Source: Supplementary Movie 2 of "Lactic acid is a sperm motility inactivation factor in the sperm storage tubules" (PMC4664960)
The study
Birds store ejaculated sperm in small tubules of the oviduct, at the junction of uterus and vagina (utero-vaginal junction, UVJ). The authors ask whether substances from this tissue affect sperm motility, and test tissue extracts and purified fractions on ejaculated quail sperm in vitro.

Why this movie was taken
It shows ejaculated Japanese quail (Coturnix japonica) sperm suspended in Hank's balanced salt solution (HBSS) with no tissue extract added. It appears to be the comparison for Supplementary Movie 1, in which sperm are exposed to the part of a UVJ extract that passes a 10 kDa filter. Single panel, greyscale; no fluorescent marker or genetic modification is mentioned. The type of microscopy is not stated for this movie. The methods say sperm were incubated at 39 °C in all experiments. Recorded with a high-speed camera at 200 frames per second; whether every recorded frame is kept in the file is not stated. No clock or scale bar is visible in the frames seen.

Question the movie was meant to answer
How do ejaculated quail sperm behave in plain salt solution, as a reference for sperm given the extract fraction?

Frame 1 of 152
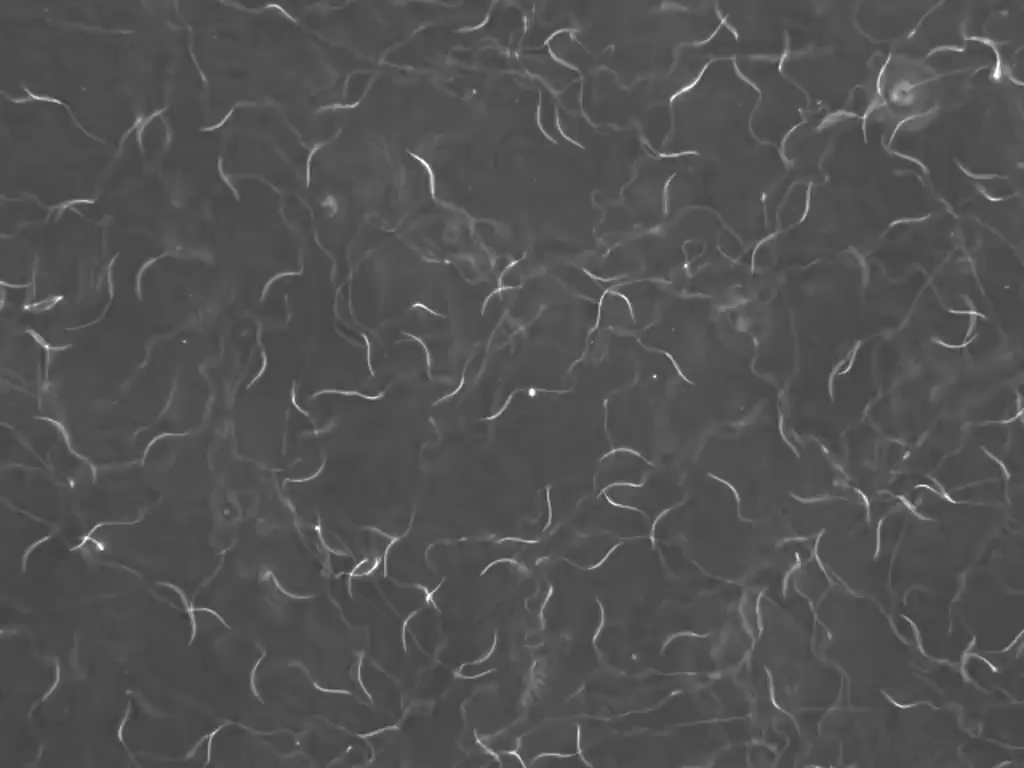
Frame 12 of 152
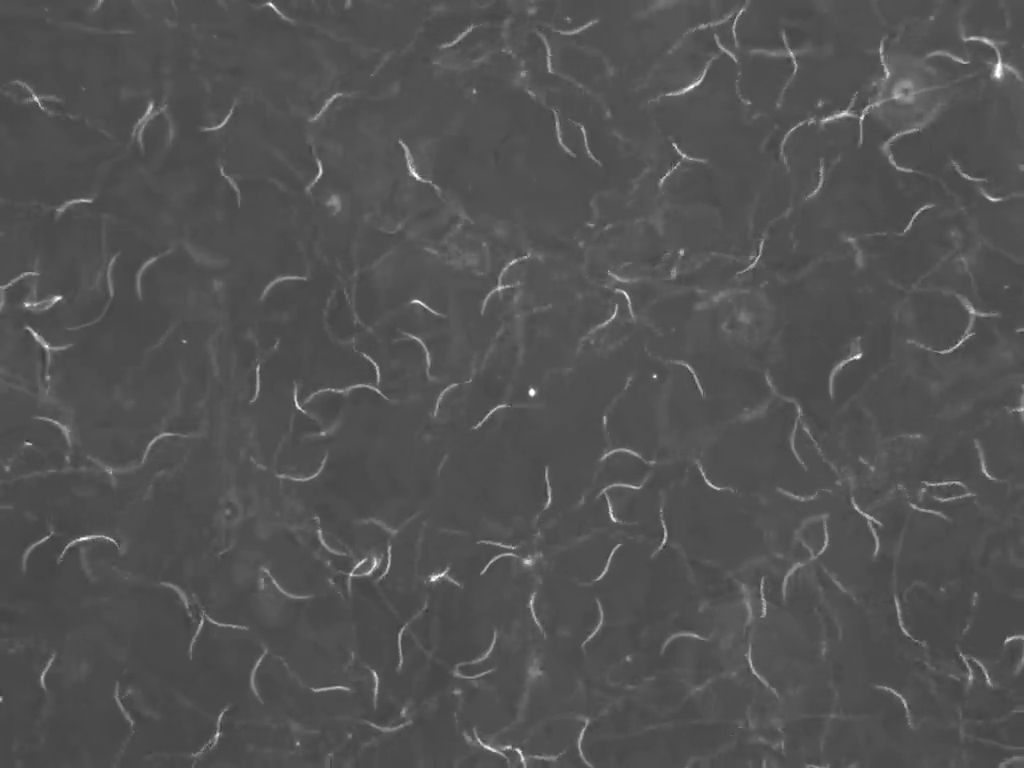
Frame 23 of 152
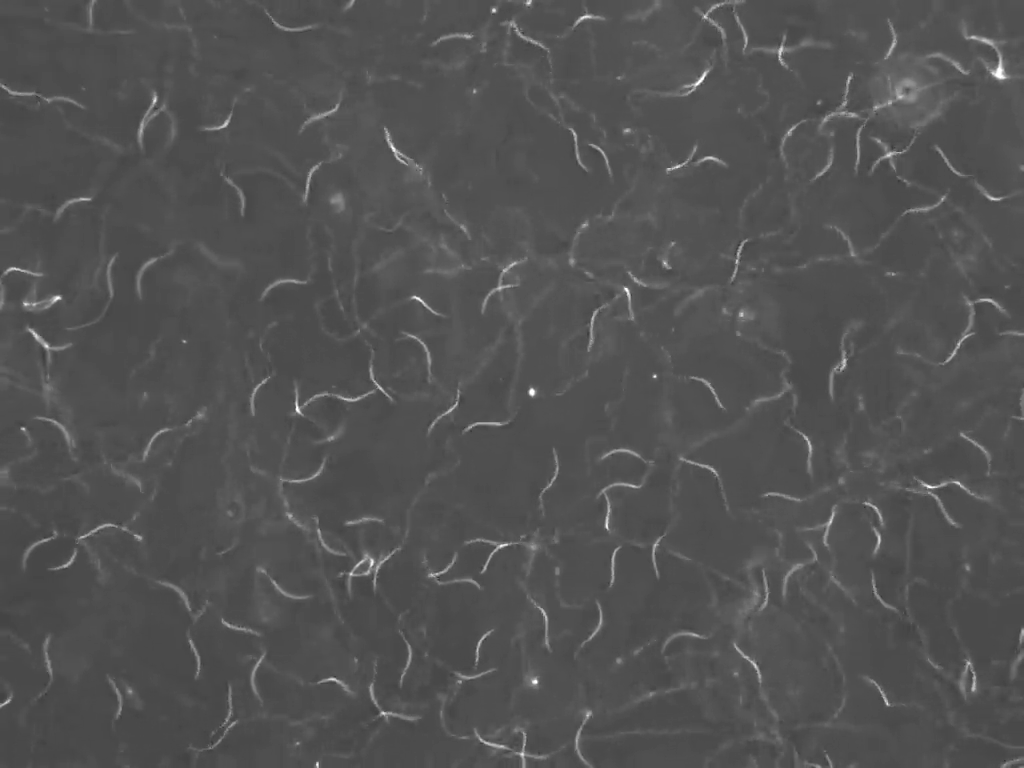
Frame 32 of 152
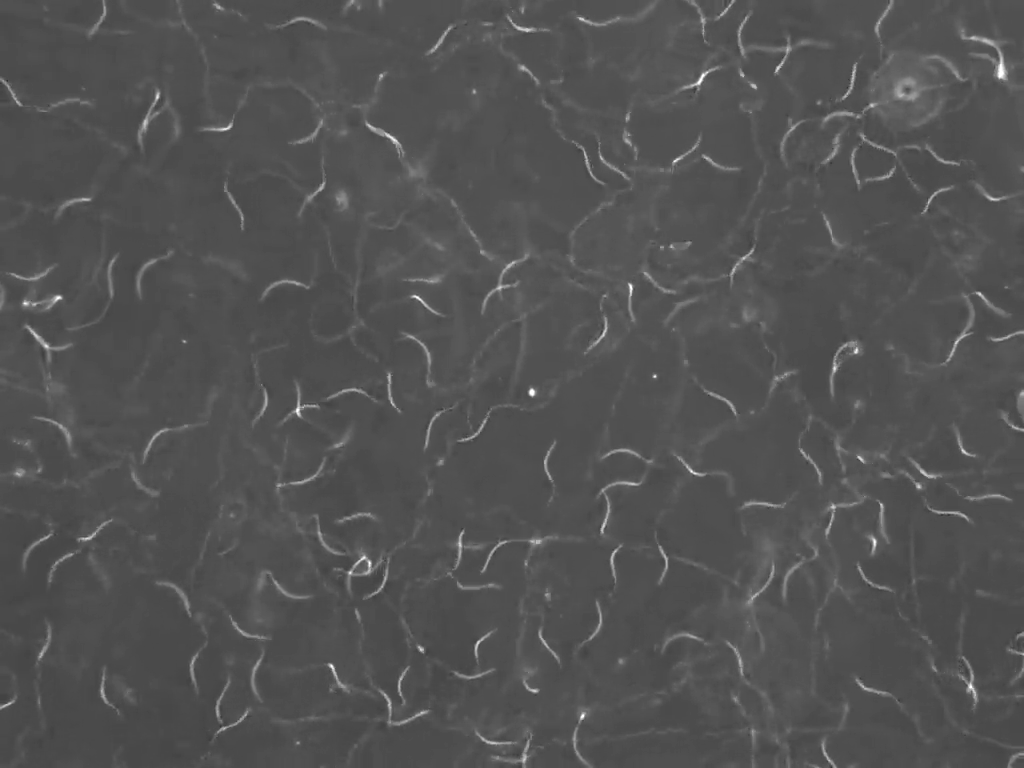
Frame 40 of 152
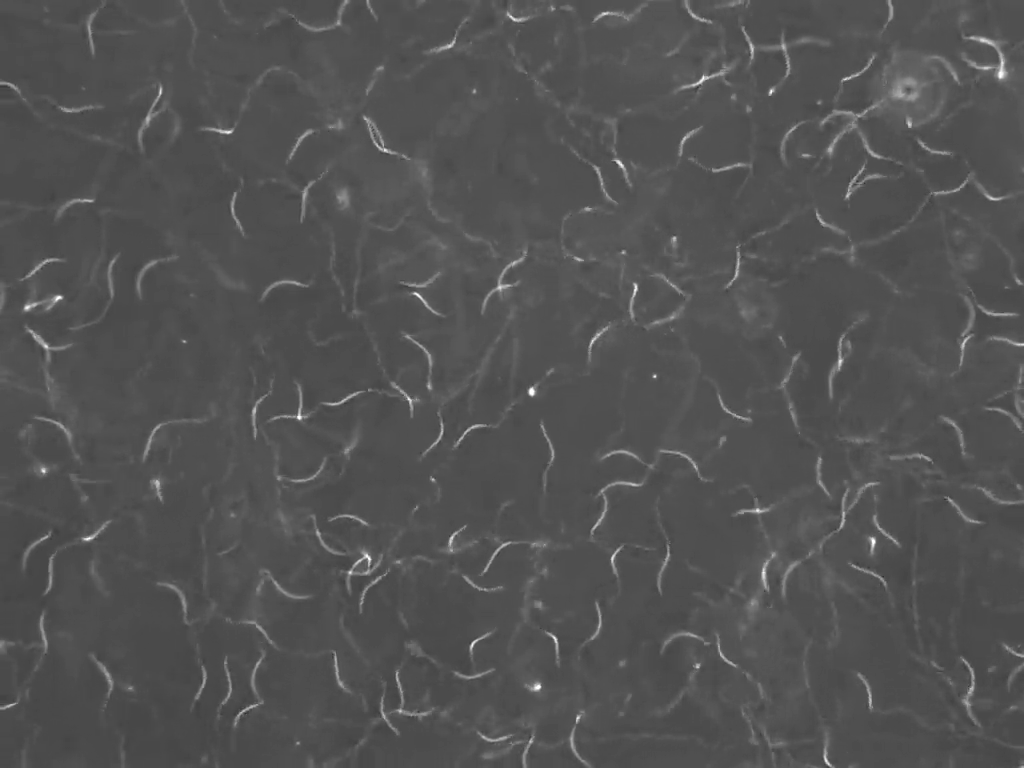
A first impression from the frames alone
The joined pair may roll as one body: its outline alternates between a lens and a single thick line. Seen: the two heads appear as one thick line (frames 1, 5, 70, 104) and at other times as a narrow lens or an X (frames 40, 56, 64, 98, 114, 126, 152), while the pair keeps advancing. Nearby swimmers part within tens of milliseconds. Inference: two opposed arcs fastened at or near both ends and rolling together would appear as a lens face-on and a line edge-on, twice per turn. That would be coupled swimming rather than two cells beating side by side. The lens is shown more often late in the movie, so the bond may be loosening or the roll slowing. I could not establish whether the pair swims faster or slower than single cells.

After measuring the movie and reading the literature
Tip-joined quail sperm pair swings out of step
In one pair of quail sperm stuck together at the front tips of their heads, the gap between the heads opens and shuts by varying amounts during each swing, which fits two similar heads swinging out of step better than a rigid pair rolling as one piece.

What cannot be tested comes first: there is one pair in one movie, depth is not recorded, and nothing is labelled. Cause and chemistry of attachment are therefore open.

Quail sperm are long thin cells whose narrow heads swing from side to side. In the salt-solution control one swimmer is a pair: its head outline flickers between a thick line, a lens and an X. The heads share a front tip in 152 of 152 frames over about 214 px, without drift or splice. Each split strand is as bright as a single head, and two tails show in frames 67-68. So the observation is confirmed.

The first reader proposed that the pair rolls as one body. The pair swings at about 12.4 Hz, if every frame is 1/200 s, and often opens twice per swing. Rolling and two heads beating out of step both predict that. The difference lies in constancy. A rigid lens should open equally each half-turn; simulated, it stays shut at most 2-3 frames. The real heads stay shut for 12 and 11 frames, and 19 openings range from 10 to 32 degrees. Late in the movie the gap widens while the midline's swing shrinks and each strand still swings about 20 degrees. Fitted over 8 windows, two equal swingers with a lag do better than a fixed rolling lens (rms 3.57 against 3.98, fewer parameters). The strict rigid reading is not supported; a flexible rolling pair is not excluded.

Several results limit my own reading. The rigid model fits some windows equally well. The lag fit is poor in frames 77-114, where heads may zip together and part. A constant lag also fails the simulation. Lag is 37-64 degrees in 6 of 8 windows and about 100 in the last 2, and that step coincides with a third sperm touching the rear. Finally, the heads' rates differ by only about 0.2-0.3 Hz, while random singles differ by a median 3.3 Hz (30 singles; 6.9% of 435 pairs below 0.35 Hz). So the pair may be loosely coupled, and I do not claim independence.

Speed, about 1.4 px/frame, is within the singles' range. Other movies opened cannot test this.

The source paper mentions agglutination only in storage tubules; Figures 1 and 4, S2 and S4 do not show the pair. Attached mouse duos and chicken bundles are known. What is left is a modest new example: one tip-joined quail pair with timing measured.

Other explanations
1. Strictly rigid roll (the finding's reading): predicts constant opening each half-turn; observed longest merger and CV lie outside the simulated range and global fit is worse. About 4%. Local windows alone do not reject it.
2. Flexible pair that rolls while its shape or separation changes: depth not recorded, so not excluded. About 15%.
3. Heads zip and unzip, main cause: fits 12- and 11-frame mergers and the one-sided openings in 81-103 better than the sinusoid lag; against, the midline/gap trade-off in 114-152. About 12% alone; may coexist with the best explanation.
4. One double-headed cell: two tails in frames 67-68 and single-brightness strands speak against, but no labels. About 3%.
5. Chance overlap: against, shared tip for 152 frames and about 214 px. About 1%.
6. Compression or repeat artefact: against, a check. Below 1%.
Contributor rather than rival: contact with a third sperm may explain the late widening; wide openings at 81-86 and 96-102 precede it.

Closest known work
Nearest opened: PMC4354980 (passages): mouse sperm tethered in duos and trios swim, some with narrowed paths; rolling is tied to the beat. Same: attached swimming duo. Left as new: one quail example, joined at head tips, with relative head timing measured.
PMC9338266 (passages): Sharkasi chicken sperm said to move synchronously, then wrap into motile bundles; cites head-to-head agglutination in tubules. Differs: bundles, no beat-by-beat timing in passages read.
PMC4123693 (passages; opening): Peromyscus aggregates gain linearity, not speed. Differs: mouse, group size.
Not opened, openings only: PMC4113993, PMC3973360, PMC7616080, coupled algal flagella that lock, slip or switch; PMC5466690, bull clusters in viscoelastic fluid. The search covers only open papers by title and abstract.

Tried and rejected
My first version said joining does not lock the beats and that lag wanders from near zero to over 100 degrees. Dropped: fitted lag is never below 37 degrees for the best amplitude (20) in a check or 35 in a check, and the beats are better matched than random singles.
Raw lens-width spectra were mixed (10-28 Hz) and undecided. Two openings per swing does not separate rolling from lag. The delayed-copy control is weak: tracks of 8-44 frames, one with a crossing cell. The simulation of two unlinked singles matches the pair's merged run and CV (3-30 frames, 0.18-0.44), so those two numbers do not exclude no coupling; only the frequency match argues against it. The slow stretch at 67-80 (0.85 px/frame) is one episode and was not interpreted. No scale bar; speeds stay in pixels. Not possible here: focus series, labels, more pairs.

